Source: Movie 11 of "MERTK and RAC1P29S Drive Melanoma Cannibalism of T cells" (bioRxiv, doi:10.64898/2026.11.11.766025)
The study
The authors culture human melanoma cell lines with Jurkat T cells (a human leukaemia T cell line), living or heat-killed, and test whether the melanoma mutation RAC1 P29S and candidate surface receptors affect how melanoma cells interact with and take up T cells.

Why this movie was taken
It shows the software segmentation used to score live co-cultures. The cells are IGR1, a patient-derived melanoma line with its own RAC1 P29S mutation (and BRAF V600E), labelled with CellTrace-CFSE (green). Living Jurkat T cells, labelled with CellTrace-FarRed (magenta), were added just before imaging. Outlines are drawn by software: white around the green melanoma mask and around free T cells (these can look greyish), yellow or orange for T cells in contact (orange: partial overlap), cyan for objects scored as engulfed. Engulfed means surrounded by green and bright in the far-red channel; small pieces count as well as cells. Single confocal slice, one panel, every 1.5 min; clock in minutes from the start of co-culture, 0 to about 748.5 min. Scale bar 20 µm.

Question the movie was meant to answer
Over about 12.5 h, how does the position of T cell material relative to the melanoma cells (free, in contact or inside) change, if at all?

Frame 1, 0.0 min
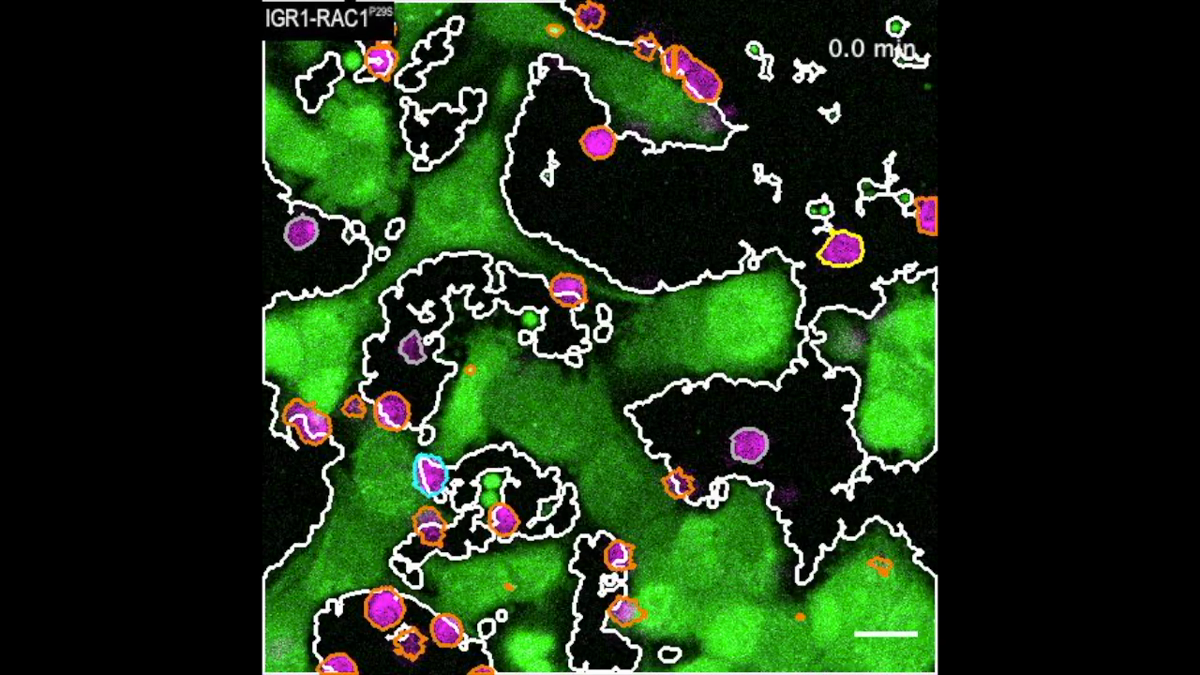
IGR1 melanoma cells form a spread, adherent sheet with open gaps, and Jurkat T cells have just settled among them. Both CellTrace dyes bind covalently to intracellular proteins, so FarRed can mark T cell fragments as well as whole cells. In other work, RAC1-GTP drives branched actin through WAVE and Arp2/3, powering ruffles, lamellipodia and the cups that enclose particles. P29S makes RAC1 cycle quickly to its GTP-bound form, so these melanoma cells may be unusually ready to wrap around what they touch. The experiment asks whether living T cells stay free, remain attached at the surface or end up inside.

At time zero, T cell material is mostly outside. Compact, rounded T cells about 10 µm across sit in the gaps, a few free and many against melanoma margins, where partial overlap is already scored. That probably reflects settling and early adhesion. One T cell bordering a gap is scored as engulfed, but a single slice this early cannot separate uptake from a T cell tucked beneath or beside a melanoma edge. Faint FarRed signal over some melanoma cells could be out-of-focus T cells. Small CFSE-bright bodies in the gaps are probably melanoma fragments, so green next to a T cell need not mean enclosure.

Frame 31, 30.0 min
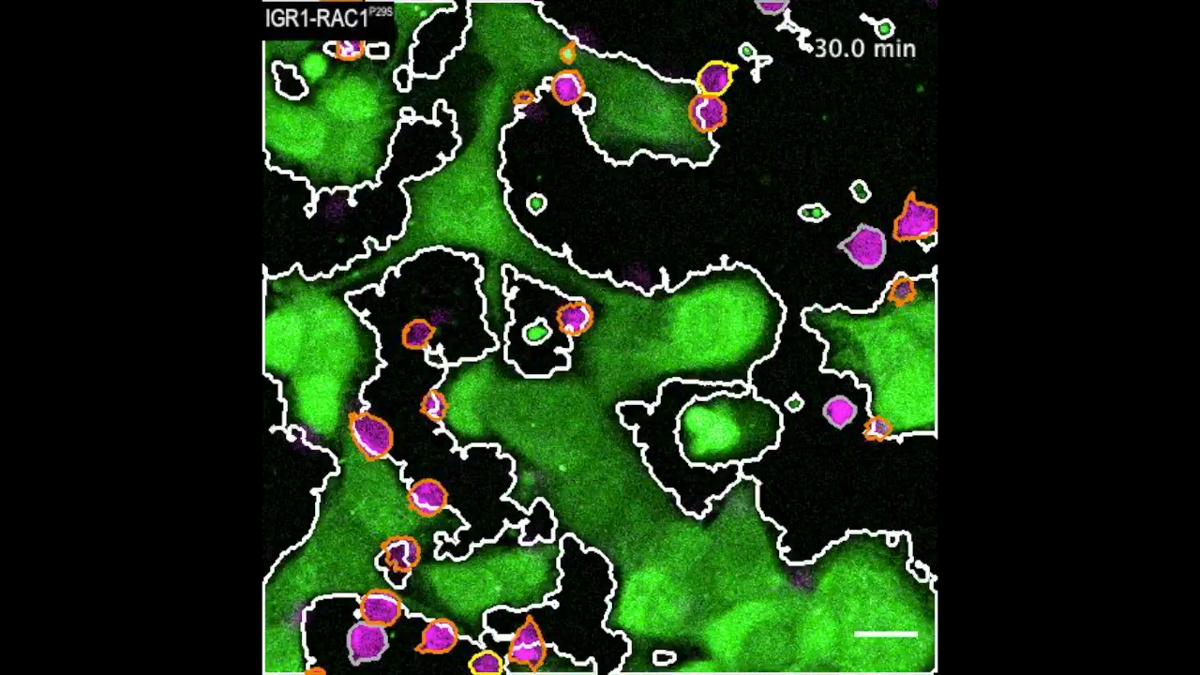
Living T cells are mostly probing and crawling along the melanoma surface, with no stable uptake yet. Many hold positions at melanoma margins while others move between gaps, and several become pointed or teardrop-shaped, as expected of cells pulling on adhesions or migrating.

The T cell scored as engulfed at the start is back to partial overlap by 9 min and still sits on the gap border at 30 min, which supports the earlier caution. Two more T cells earn that score briefly, at 9 and 19.5 min. The latter dims and shrinks at its melanoma border within about 5 min, leaving only a faint trace by 30 min; it probably slid above or below the slice, since digestion would be very fast, though uptake out of plane remains possible.

Melanoma edges also reshape, consistent with active actin protrusion and retraction. A CFSE-bright, rounded melanoma body with a dimmer surround appears in a formerly empty gap by 24 min, perhaps a detached or dying cell that settled there.

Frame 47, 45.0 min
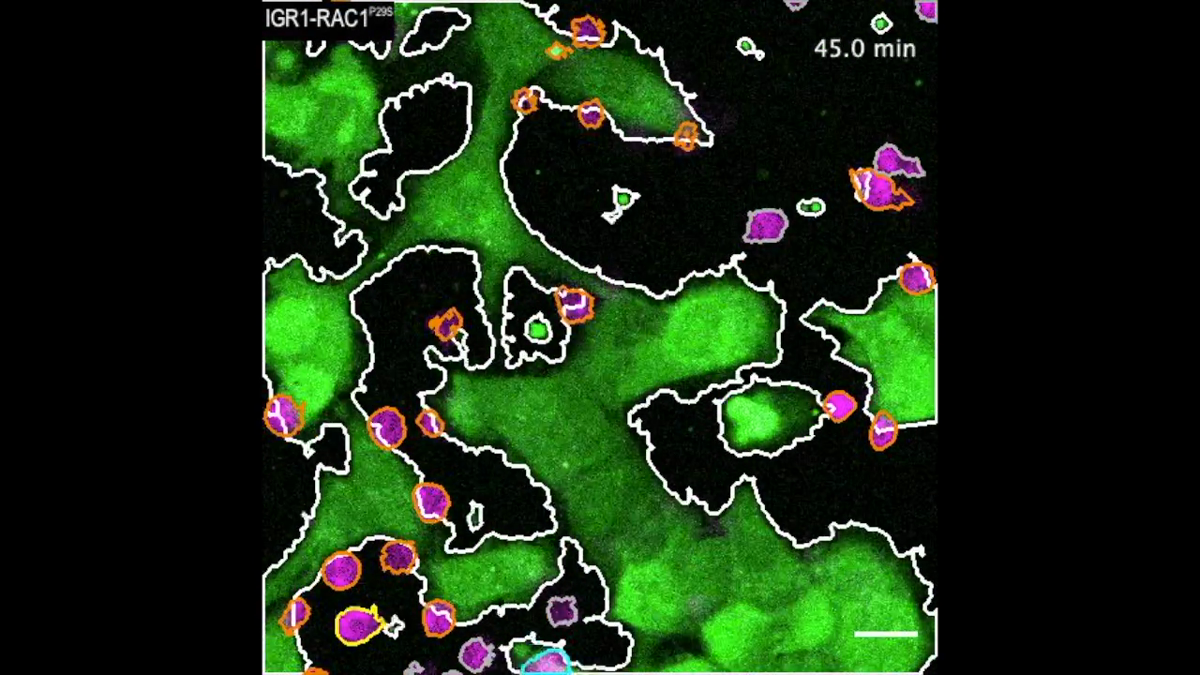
Contacts are still mostly reversible, but some T cells are now tethered while others keep searching. Two T cells along the lower-left melanoma margins hold nearly the same place throughout, as does one bordering the small central gap, suggesting firm adhesion. The pair at the tip of the upper melanoma cell leaves its original spot by about 40 min as that tip narrows to a point, and T cells in the open gap regroup and elongate.

Melanoma movement also creates contact. The CFSE-bright rounded body advances roughly 10 µm, mostly after 39 min, until its dim border overlaps a stationary T cell at 45 min. That dim surround is probably a thin lamella, so this looks more like a living, motile cell than the dying one I suggested.

At the lower field edge, a T cell scored as partially overlapping becomes scored as engulfed by 43.5 min. CFSE overlaps its FarRed signal at 43.5 and 45 min, consistent with early wrapping, but melanoma cytoplasm above or below it would look the same.

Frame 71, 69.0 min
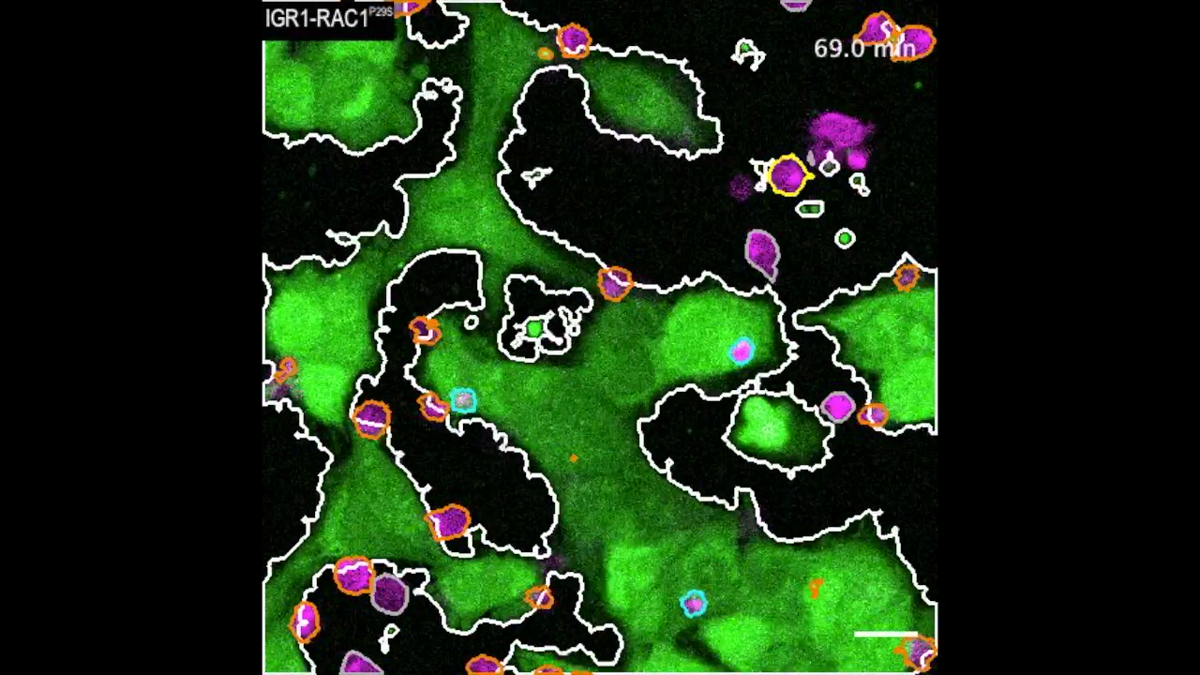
One T cell now gives the best candidate for uptake so far. By 57 min it is squeezed between the right-central melanoma cell and the CFSE-bright rounded cell. Between 61.5 and 66 min its FarRed signal moves about 9 µm inward, and at 69 min it is a compact, bright spot ringed by CFSE. That fits rapid RAC1-driven wrapping, or a T cell actively burrowing in, though it could equally be crawling over or under the melanoma.

Such crawling is plausible: the T cell I called firmly adherent at the small central gap has travelled about 15 µm across the intervening melanoma to the upper margin, without visible capture.

The two other engulfed scores are weaker. In the lower cluster, haze present since 45 min sharpens in place, probably T cell material entering the slice; the other brightens beside a T cell at the margin. The lower-edge candidate returns to partial overlap, so its uptake remains unproven.

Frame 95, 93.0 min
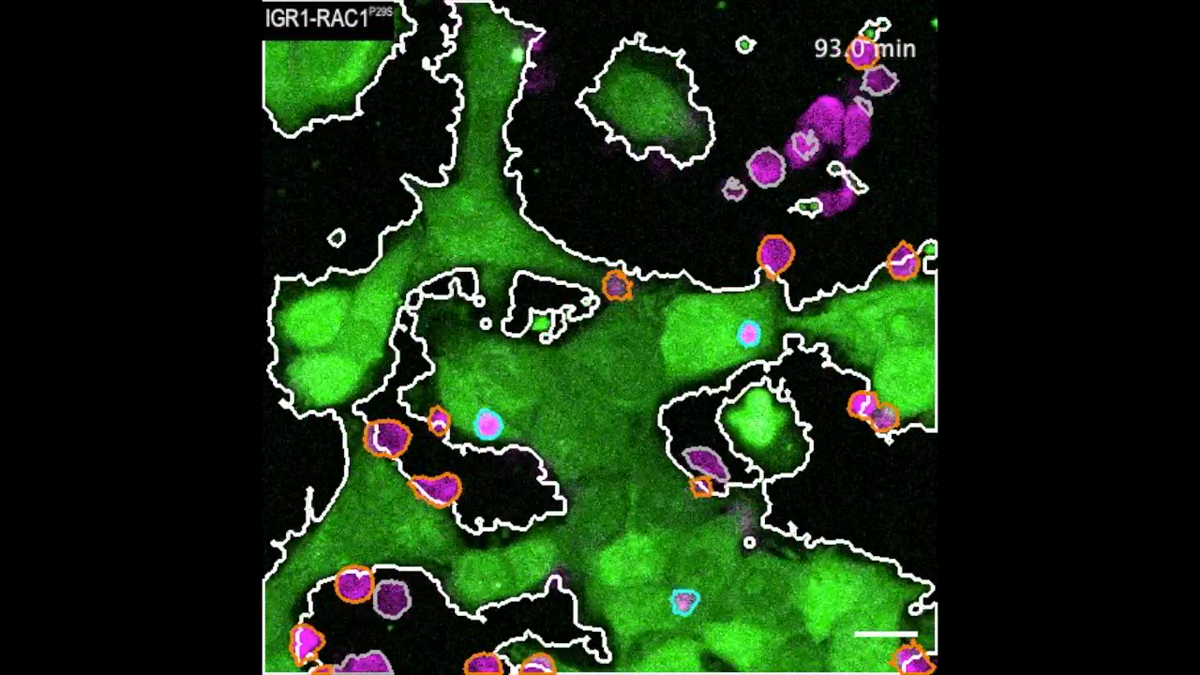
Some T cell material is now staying inside melanoma outlines, while most T cells remain outside. The right-central candidate keeps its compact, CFSE-ringed FarRed signal throughout, supporting retention after wrapping or entry. The margin candidate I called weak now looks stronger: its FarRed signal brightens by 78 min, separates from the T cell beside it, and ends about 11 µm from where it started. Melanoma flow may be carrying an internalized body, but a T cell moving into the slice could also brighten. Both spots look smaller than many free T cells, so they may be condensed cells, fragments or partial cross-sections.

The lower-cluster body persists almost in place, but the lower-edge candidate again reverts to partial overlap by 93 min.

Near the crescent gap, a sharp T cell at 78 min becomes haze at 81 min and fades as dim melanoma lamella spreads there, probably sliding out of plane. Melanoma cells also rearrange: the upper cell loses its bridge by 85.5 min, while the right-hand neighbours join.

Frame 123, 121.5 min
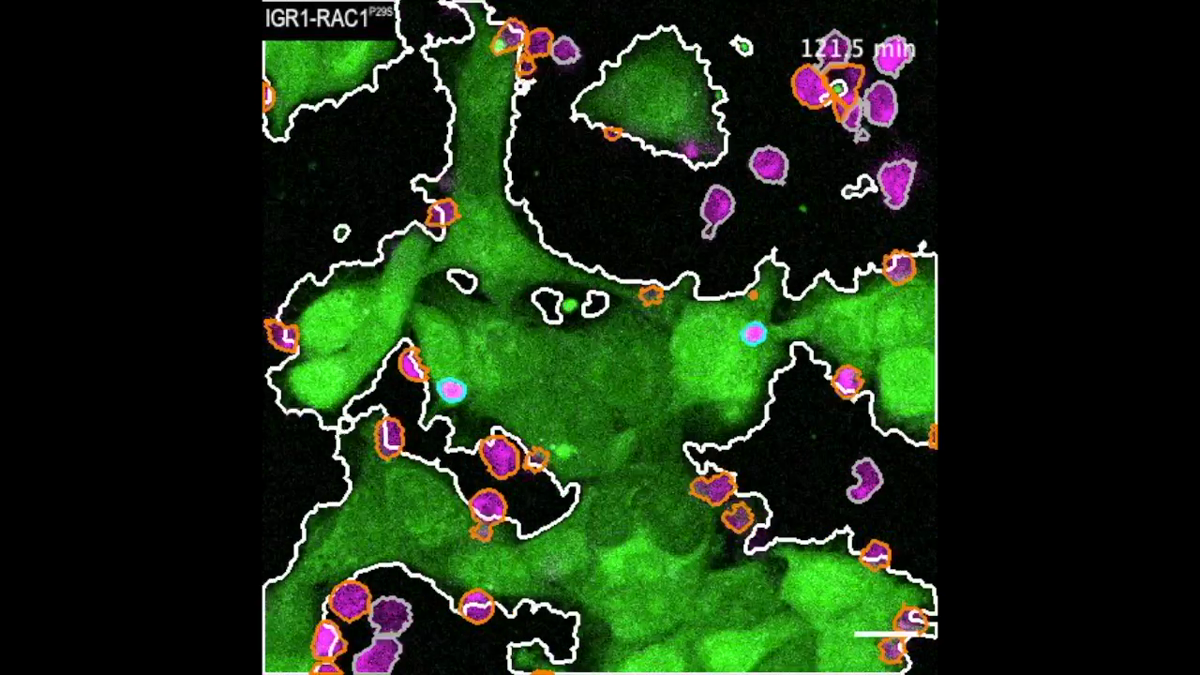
Two T cell bodies now look durably retained by melanoma cells, while the surrounding T cells keep attaching and releasing. The right-central body stays compact, bright and ringed by CFSE throughout, now more than 50 min after it moved inward. The margin body drifts steadily about 16 µm toward the upper left without losing its ring, roughly alongside the brighter cell body around it. Carriage inside a moving melanoma cell is therefore the likeliest reading, though one slice still cannot exclude a T cell held above or beneath.

The lower-cluster body fades and loses its engulfed score by 99 min, which weakens that candidate; slipping out of plane is likelier than digestion. T cells at the lower edge and in the left-hand notch also score as engulfed only briefly. On the upper margin, a T cell detaches by 99 min.

Between 111 and 121.5 min, the CFSE-bright rounded melanoma cell closes the gap to its neighbour and loses its distinct outline, probably by spreading against the sheet.

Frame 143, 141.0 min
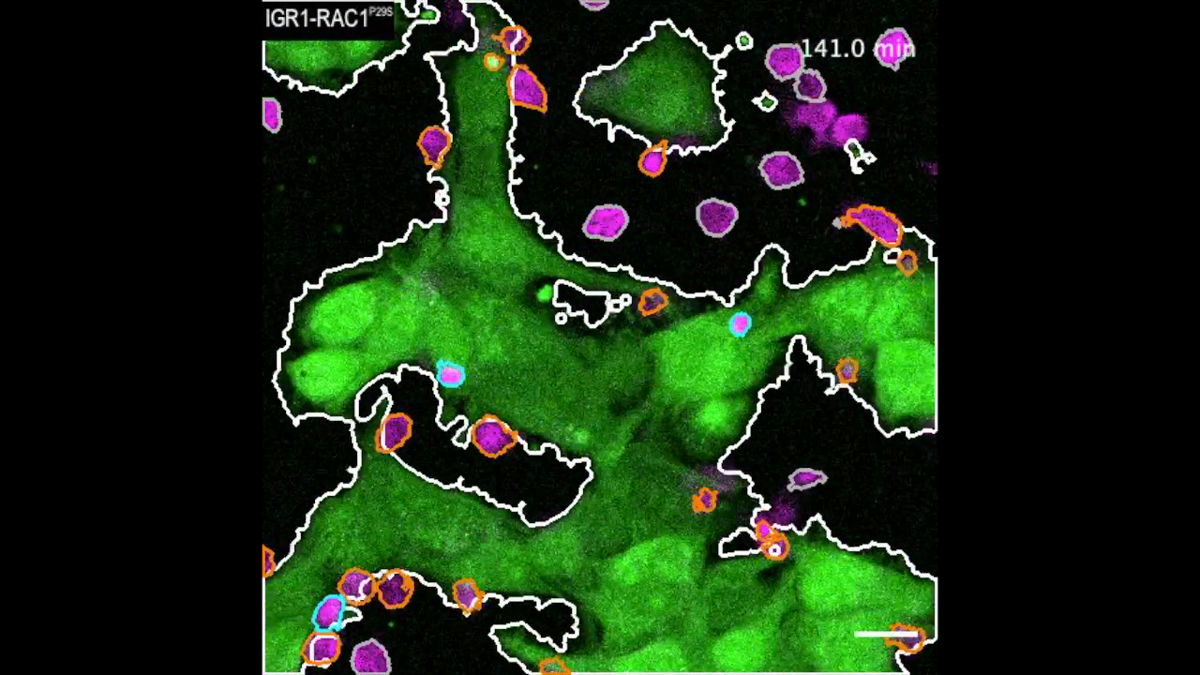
The two retained T cell bodies stay put while living T cells around them keep cycling on and off the melanoma surface. The right-central body remains bright and CFSE-ringed, shifting only about 5 µm, now more than 70 min after it moved inward. The margin body also persists, but the edge of the crescent gap now lies beside it, so its enclosure is less certain.

Contact is made and broken within minutes. One T cell touches the upper melanoma margin at 123 min and is free by 132 min, while another approaches the upper melanoma column and contacts it by 139.5 min. A third stretches to nearly 20 µm along the right-hand edge, probably crawling.

At the left junction, a T cell moves inward and fades to haze, probably above or below the melanoma. The right-notch T cell scores as engulfed at 127.5 and 132 min, then reverts. A lower-left margin score at 139.5–141 min is too new to judge.

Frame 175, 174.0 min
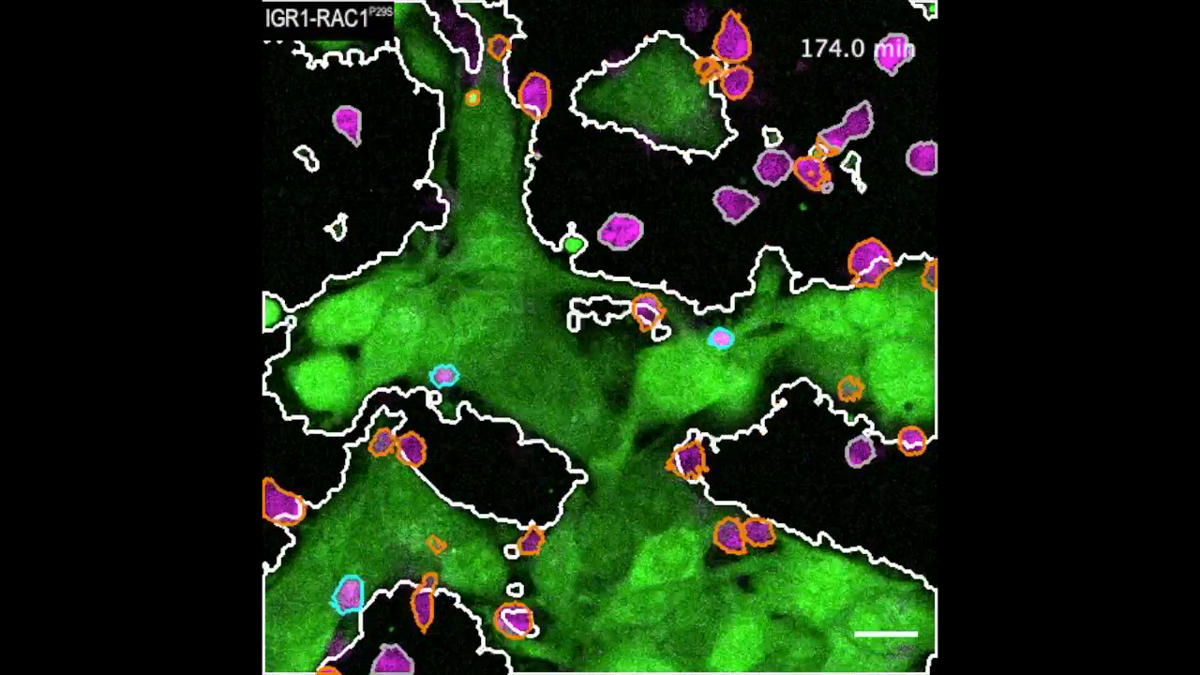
Melanoma cells may now hold a third T cell body, while most contacts elsewhere stay reversible. The lower-left T cell too new to judge at 141 min keeps its engulfed score in the sampled frames and shifts several micrometres inward. CFSE overlaps it more clearly at 174 min as the margin lies farther beyond it. That fits wrapping of a whole or nearly whole T cell, though melanoma spreading over it would look similar. The right-central body stays ringed, now over 100 min after moving inward; the margin body persists but looks smaller, perhaps from a shift in depth.

Other engulfed scores look more like trapping between cells. As melanoma closes part of the lower gap, a T cell is left in a small CFSE-poor pocket, scored as engulfed at 163.5–168 min and as partial overlap at 174 min. The right-notch T cells also revert as that notch closes. On the right-hand upper margin, a T cell leaves by 157.5 min and contact resumes by 168 min, so motility continues.

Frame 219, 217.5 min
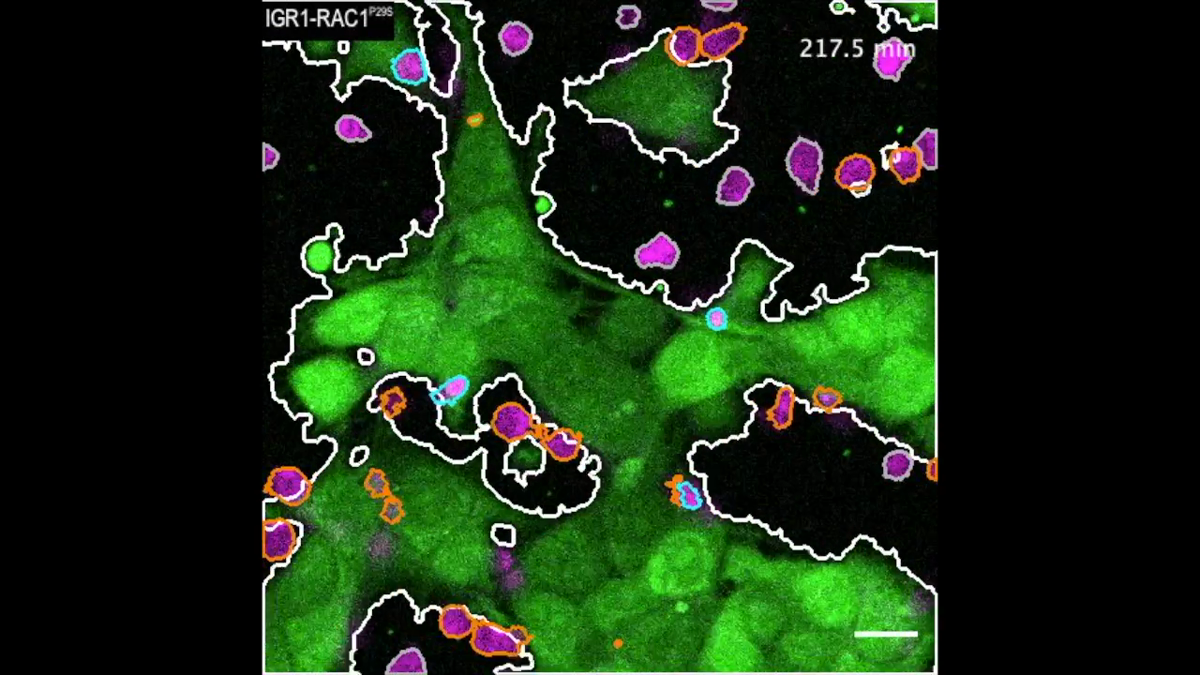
The right-central T cell body remains the strongest case of retention. It stays compact and CFSE-ringed throughout, shifts only about 6 µm, and is now nearly 150 min past its inward move. The third body I proposed at lower left is now uncertain: it loses its engulfed score by 180 min, and its faint remnant shifts about 13 µm through the sheet by 204 min. That suits a T cell crawling above or below the melanoma, or an enclosed one carried out of focus. The margin body persists apart from a momentary partial overlap at 195 min. From about 189 min a second, dimmer T cell body lies against its gap-facing side and shares its outline, so the score there now covers two objects, one of them bordering the open gap.

Melanoma cells remodel around these contacts. They bridge the crescent gap by 204 min, and two T cells come into view in the remaining space by 217.5 min, probably from another plane. The upper column narrows to a point while its attached T cell detaches by 204 min.

New engulfed scores at the right notch and upper left are too recent to judge; the upper-left one first appears at about 205 min as dim FarRed signal already within the melanoma. In the open gap, some partial-overlap scores come from T cells touching CFSE-positive fragments, which they may be dragging.

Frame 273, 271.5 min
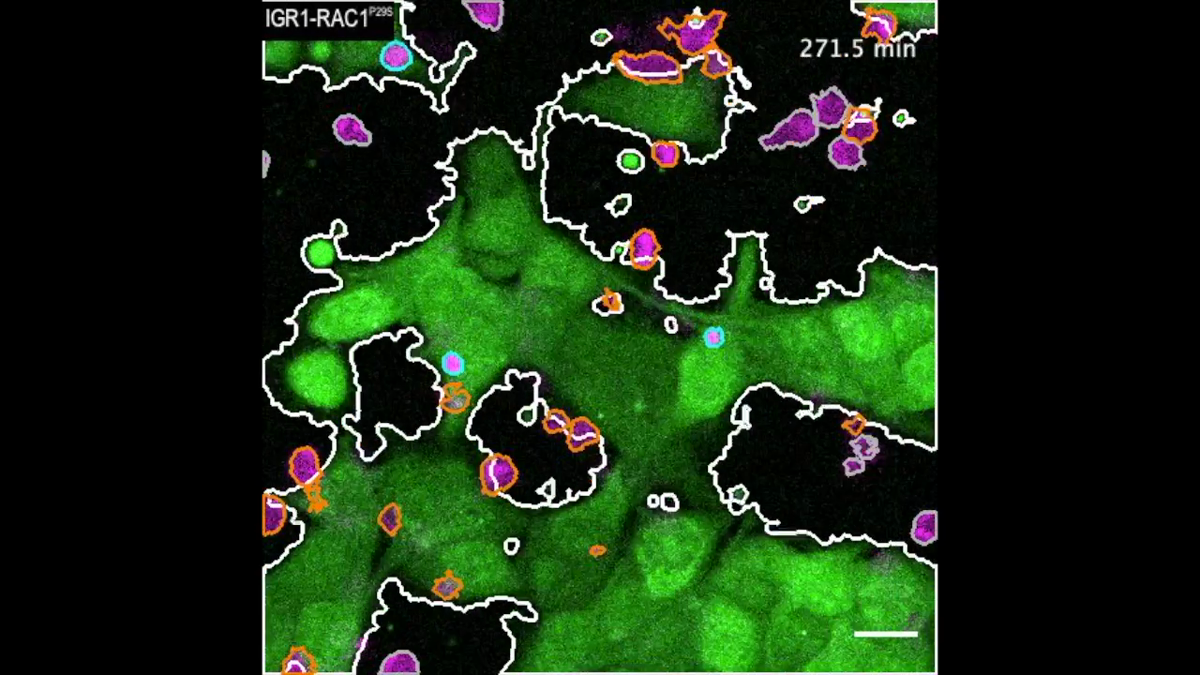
Melanoma cells keep T cell bodies at three sites, while living T cells outside still make reversible contacts. The bright part of the margin body moves about 6 µm away from the crescent-gap edge, mostly by 243 min, and leaves its dimmer companion below it in the thin melanoma strip between two gaps. That fits movement deeper into the melanoma cell, perhaps as condensed T cell material or a fragment. The gap then extends back beside the bright body at about 252–261 min, so its closure remains unproven. The upper-left candidate keeps its engulfed score in every frame and becomes rounder, making it a credible third case, although one slice cannot prove closure. The right-central body persists, about 200 min after its inward move.

The right-notch candidate fails: it reverts to partial overlap by 228 min and then disappears from the slice. Elsewhere, T cells regroup in the open gap, and one free T cell meets the upper margin by 264 min. The melanoma column's thin tip retracts between 243 and 253.5 min, leaving a blunt end.

